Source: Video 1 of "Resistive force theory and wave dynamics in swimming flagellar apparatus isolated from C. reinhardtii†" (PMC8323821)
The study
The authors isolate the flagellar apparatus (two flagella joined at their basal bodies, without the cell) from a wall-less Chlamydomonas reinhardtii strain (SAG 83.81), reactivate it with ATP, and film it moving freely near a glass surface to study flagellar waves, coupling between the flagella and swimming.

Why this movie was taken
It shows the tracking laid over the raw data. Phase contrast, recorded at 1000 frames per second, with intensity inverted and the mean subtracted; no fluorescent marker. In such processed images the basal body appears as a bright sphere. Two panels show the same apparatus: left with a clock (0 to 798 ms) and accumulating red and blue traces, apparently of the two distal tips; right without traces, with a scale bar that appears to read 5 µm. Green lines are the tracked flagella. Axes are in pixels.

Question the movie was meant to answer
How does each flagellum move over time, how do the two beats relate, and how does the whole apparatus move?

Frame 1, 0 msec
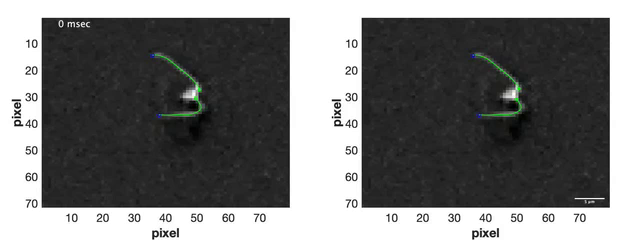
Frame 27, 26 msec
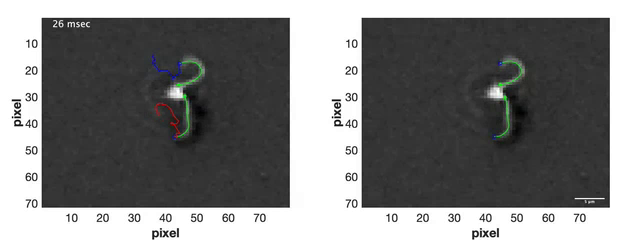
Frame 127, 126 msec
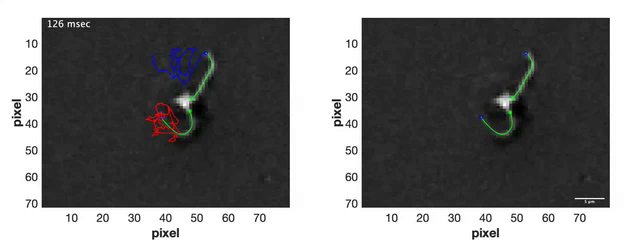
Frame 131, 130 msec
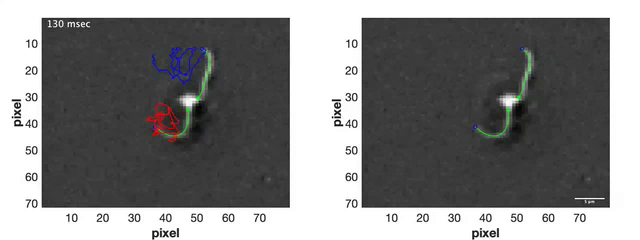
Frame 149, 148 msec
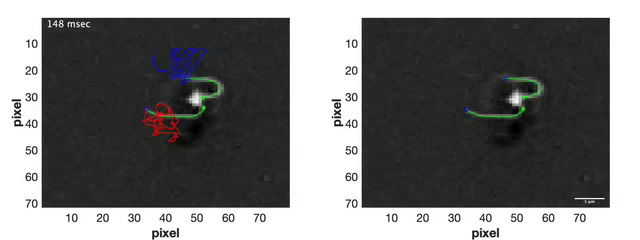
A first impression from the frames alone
The apparatus circles toward its faster flagellum, on an arc tighter than one flagellar length. Frames: the slower flagellum's tip loops march around roughly half a turn, while the faster flagellum's tip loops crowd near the centre of the arc. The basal bodies follow a curve with a radius of only a few µm, ending about 9 µm from the start after turning by about 200°. Known (earlier notes): in two of the study's model movies, a frequency difference alone turned the model toward its slower flagellum, whereas giving the slower one the larger swing turned it toward the faster. Inference: larger bends in the slower axoneme probably outweigh its lower beat rate, so waveform rather than frequency sets the steering sign. A tilted basal angle, glass drag or a difference in height above the glass could also do this.

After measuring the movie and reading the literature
Bigger swing of slower flagellum sets turning
In the two pairs of freed algal flagella that were tracked (2 of 2), the pair circles toward its faster-beating flagellum, and a drag model fed with the measured shapes suggests that this is because the slower flagellum swings about 1.3 times as widely.

Two flagella joined at their bases should swim straight if they beat alike. This pair curls clockwise, with the slower flagellum sweeping the outside and the faster one crowded near the centre. I digitised both tracked lines in all 400 distinct frames and corrected a stretch of the display. The flagella beat at 22.4 and 26.5 Hz. The body turns 197 degrees in 0.8 s while the basal body moves 8.8 um on an arc of radius 4.2 um, under half a flagellar length. This is seen, and it repeats in 2 of 2 tracked apparatuses: in Video 15 the 23.1 Hz flagellum is outside and the 27.3 Hz one inside.

The cause is inferred, not shown. Distance from the glass, 3D shape and a tilted base were not tested. What could be tested is whether measured waves, in a drag model, choose this side. They do, in 2 of 2: -2.5 rad/s for Video 1 and -1.5 for Video 15. Exchanging the beat rates strengthens the turn, so the rate difference opposes it. Giving both flagella one waveform, or exchanging their dynamic waves or only their swing amplitudes, reverses it. The slower flagellum swings 1.34 and 1.27 times as widely. Mean curvature barely matters. The signs hold with any quarter of the record left out.

Several results went against a simple reading. The phase-averaged model gives 58% of the measured turn in Video 1 and about a third in Video 15; the raw shapes give 67% in Video 1. In Video 15 curvature is not greater in the slower flagellum, so 'larger bends' must be narrowed to 'wider angular swing'. Wave shape, a slightly greater length and, in Video 15, basal swing also contribute. The inner flagellum of Video 1 may beat partly out of plane, which could shrink its apparent swing. Video 15 was tracked less cleanly, and its basal path could not be measured.

The paper plots much of this: tip traces (Fig. 1G), basal path (Fig. 2), and a drag-model turn with both rates labelled (Fig. 5). Its Fig. 8 states for idealised waves that the slower flagellum needs the larger amplitude to switch the turn. Fig. 6, which compares model and measured rotation for this experiment, was known only from its caption, and Figs 3, 4, 7, supplement s023 and Table S1 were not seen. Steering by unequal amplitude in Chlamydomonas is established. What is left as new is the measured swing ratio and the exchange test on real waves, in two apparatuses of the paper's ten: a new case of the paper's own model prediction.

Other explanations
1) Frequency difference drives the turn: in the model it pushes the other way in 2 of 2 (contribution +0.7, +0.8 rad/s). <3%.
2) Mean curvature sets the sign (paper's eq. 17; 0.285 against 0.268 per um in its Fig. 1H): exchanging the static bend leaves the sign (-2.7 / -2.4; contribution +0.12 / +0.31), and in Video 15 the slower flagellum has the smaller mean curvature (0.234 against 0.250). About 5%.
3) Tilted base angle: for it, nothing measured; against it, only that dynamic exchanges alone reverse the turn. Not truly tested. About 7%.
4) Wall drag, height difference or out-of-plane beating: for it, part of the turn is unexplained, and in Video 1 the inner flagellum's projected length varies more (CV 0.106 against 0.072), which could also shrink its apparent swing; against it, in Video 15 the two vary alike (about 0.15 each). Not excluded. About 15%.
5) Tracking artefact: for it, the base lies behind the bright body, snake ends sometimes jump, and Video 15 had 26 and 20 bad frames of 500; against it, the signs hold in every quarter left out. The turn itself is plain in the raw frames; the amplitude ratio could be affected. About 5%.

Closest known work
PMC8323821 (source, opened) is the nearest: same apparatus, same turn plotted and simulated, and the rule that larger amplitude can beat frequency in model waves. Left as new: the measured swing ratio (1.34 and 1.27) in 2 of 2 real apparatuses, and the exchange tests on measured waves.
PMC11098555 (opened, passages): Chlamydomonas steers by differential beating amplitude; intact cells with synchronous beating, not isolated pairs.
PMC3973360 (not opened, search listing only): cis/trans waveforms in pipette-held cells.
PMC12423655 (not opened, search listing only): shape modes with swimming simulation under changed viscosity.
Three searches listed no exchange test on isolated apparatus; this is a limited search.

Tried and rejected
Checks assumed square display pixels; lengths, radius (3.5 um) and net path (7.3 um) there are superseded by checks. A check's rates are doubled by a time-step error; only its signs (stable for drag ratios 1-3, body drag on or off, three base gaps) are used. In Video 15 basal-body detection failed twice, so its arc radius, net path and direct drag simulation (-4.2) are discarded; turn rate and exchange tests do not use that position. Its length scale is assumed, and its two flagella disagreed on the best aspect ratio (1.35-1.5 and 1.18); I used the axis ticks (1.35). Single exchange of 'base swing' or 'bending wave' breaks their phase relation, so I rely on the combined dynamic exchange and on amplitude scaling. Amplitude scaling scales all three harmonics together.

